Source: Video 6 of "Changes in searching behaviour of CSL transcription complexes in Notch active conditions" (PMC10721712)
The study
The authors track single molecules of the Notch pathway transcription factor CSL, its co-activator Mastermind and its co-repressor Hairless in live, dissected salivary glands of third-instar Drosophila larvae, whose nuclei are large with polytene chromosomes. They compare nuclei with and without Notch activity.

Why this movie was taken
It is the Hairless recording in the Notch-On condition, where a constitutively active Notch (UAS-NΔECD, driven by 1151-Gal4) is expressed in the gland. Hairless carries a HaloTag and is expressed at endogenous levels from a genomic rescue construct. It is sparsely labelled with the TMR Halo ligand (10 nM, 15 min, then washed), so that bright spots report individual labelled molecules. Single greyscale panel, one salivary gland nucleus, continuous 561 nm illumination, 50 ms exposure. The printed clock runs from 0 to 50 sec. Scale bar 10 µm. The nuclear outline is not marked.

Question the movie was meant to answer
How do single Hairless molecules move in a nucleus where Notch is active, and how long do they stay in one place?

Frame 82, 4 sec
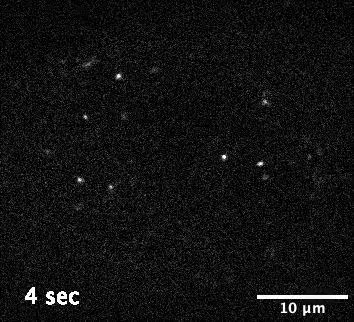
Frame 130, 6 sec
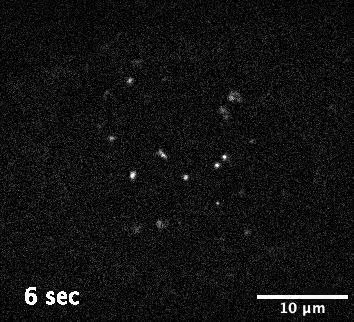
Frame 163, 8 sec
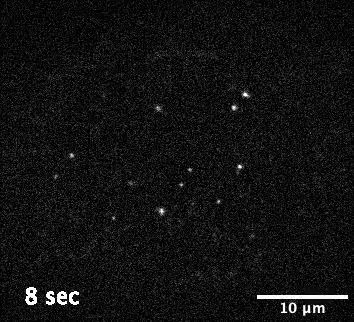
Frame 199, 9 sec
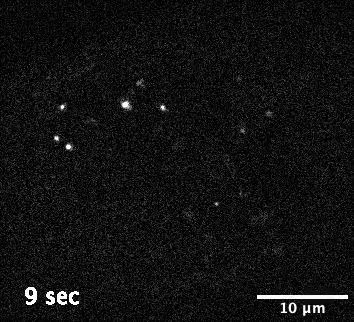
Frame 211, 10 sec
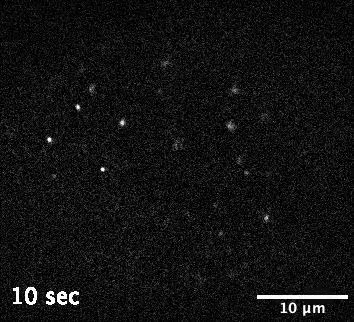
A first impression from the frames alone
Many of the multi-second Hairless holds fall along one narrow strip. Seen: across the movie, many separate multi-second holds lie in a band about 2 µm wide and 9 µm long. They include the 4-6 sec bright hold, the dim 5-9 sec site below it, the holds at 13-14 sec, the dim lower site at 13-18 sec, the 24-29 sec hold, the 33-35 sec hold, the 34-50 sec site and the compact 44-48 sec molecule. The notes treated these one by one and only called them 'right side'. Inference: the strip could be a polytene chromosome arm lying in the focal plane, so that binding sites recur along one axis. Some long holds lie elsewhere (low left, right edge, upper right), so the pattern is an enrichment and was picked out by eye.

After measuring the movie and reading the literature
Long-held Hairless spots lean towards a strip
In this one fly salivary gland nucleus 9 of 52 places where Hairless stayed for at least 2 seconds lie in one narrow strip, but a strip this good can turn up by chance when it is picked after looking, and the movie cannot show whether it is a chromosome arm.

Hairless reaches DNA through CSL, so in a polytene nucleus its long stops should fall where chromosomes lie. The first reader saw many multi-second stops in one narrow strip and proposed a chromosome arm. Two things must be said first: the movie has no DNA channel, so the arm cannot be tested here, and the tests that allow for choosing the strip by eye do not support it.

The stops are there. Of 52 places in this nucleus where a molecule stayed 2 s or more, nine fall in a box of 2.3 by 9.5 um, about 3% of the nuclear area. Brief in-focus visits put only 14 of 417 sites there, an odds ratio of 6. For stops of 1 s or more it is 13 of 130. They occur in both halves of the recording, 6 of 29 and 3 of 25, and the longest-lived site does not drift.

But this box was drawn around the stops. When stop labels were shuffled among brief visits, some strip did as well in at least 79% of shuffles. Against uniform scatter P is 0.095 for the longer stops and 0.49 for the wider set; against jittered positions the best strip gives 0.255 and 0.945. The scan found 12 planted stops but not nine or six, so a modest real enrichment would be missed. Strips chosen in one half of the movie kept more stops than brief visits predict in three of four held-out comparisons and fewer in one; they were other strips. Long stops may therefore be lastingly patchy, without singling out this line.

The layout offers an ordinary reason for a straight edge. A nearly empty zone lies to the left, and detections resume abruptly at the border. To the right they continue as a broad field in the middle of the strip, and the lower half shows no ridge of brief visits. A clear ridge lies just above it, so an arm running in and out of focus remains possible. No other opened movie is of Hairless; three of three analysed lack a comparable near-vertical strip.

The paper plots a streaked Hairless density map in Notch-On and maps clusters of bound CSL, with no Hairless enrichment at E(spl)-C. Earlier work showed chromosomal bands of Su(H) in live glands. Hairless binding that follows chromosomes would be expected.

My judgement: the count is right; alignment beyond chance is not shown; the arm is untested. A DNA label in the same nucleus and a longer recording would decide.

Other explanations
1) A real polytene arm in the focal plane, about 27%. For: salivary nuclei contain such arms (established); elongated ridges are visible, one at x220-240, y85-139, just above the strip (short tracks 70 and 78 per 10 px, neighbours 31 and 41); both halves of the box are hold-rich (4 and 5 of 52 sites, short 8 and 6 of 417). Against: at y139-180 the field is broad, not 2 um wide; at y180-221 short tracks form no ridge (28, 12, 45 across x210-240). Untested: no DNA label.
2) Focus: where the section is sharp, holds last longer, about 9%. For: holds are tighter spots (median concentration 0.43 against 0.39), blurred rings fill the upper left. Against: the fixed-box excess survives focus matching.
3) The E(spl)-C locus itself, about 3%: loci in Fig 3 are shorter bands, and Hairless is not enriched there in Notch-On (1.18 +/- 0.32); yet its bound share near the locus rises (Fig 3F), so not excluded without the locus channel.
4) Drift or camera artefact, under 1%: the 16 s site stays within about 0.2 px.

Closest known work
PMC10721712 (source, opened): same data; patchy Hairless density map and clusters of bound CSL. Left over: the position of long Hairless holds along one strip, unproven.
PMC5855320 (Gomez-Lamarca 2018, opened in passages): nearest earlier paper. Live salivary nuclei; Su(H) forms a prominent chromosomal band and weaker bands in Notch-On; corepressor recruitment rises; Hairless residence similar to Su(H), which is 0.5-2 s by FRAP. Same: binding on polytene chromosomes. Differs: ensemble bands, not single Hairless holds along an arm.
PMC8352592 (BRM in live polytene nuclei; abstract only, not opened): binds decondensed chromatin and is excluded from condensed chromatin. Different protein and readout.

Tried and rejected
Unmerged tracks against short tracks were strongly significant, but for other places, and this faded after merging repeats and trimming to in-focus nuclear tracks. Nearest-neighbour distances of hold sites lie inside the shuffled range (11.1 px in 9.5-11.3; 15.6 in 14.2-19.0). Equal-area squares did no better than chance against short tracks, though >=1 s sites are patchy against uniform positions (P=0.035). An idea that the lower half has unusually few brief visits was dropped: 6 of 417 in-focus sites is near its area share. One strip-test script returned nothing and was rerun. Matching Fig 3A to the movie was not reliable. The exact 21 x 86 px box was not itself given a family-wise shuffle against short tracks; the 18 x 82 px version was.

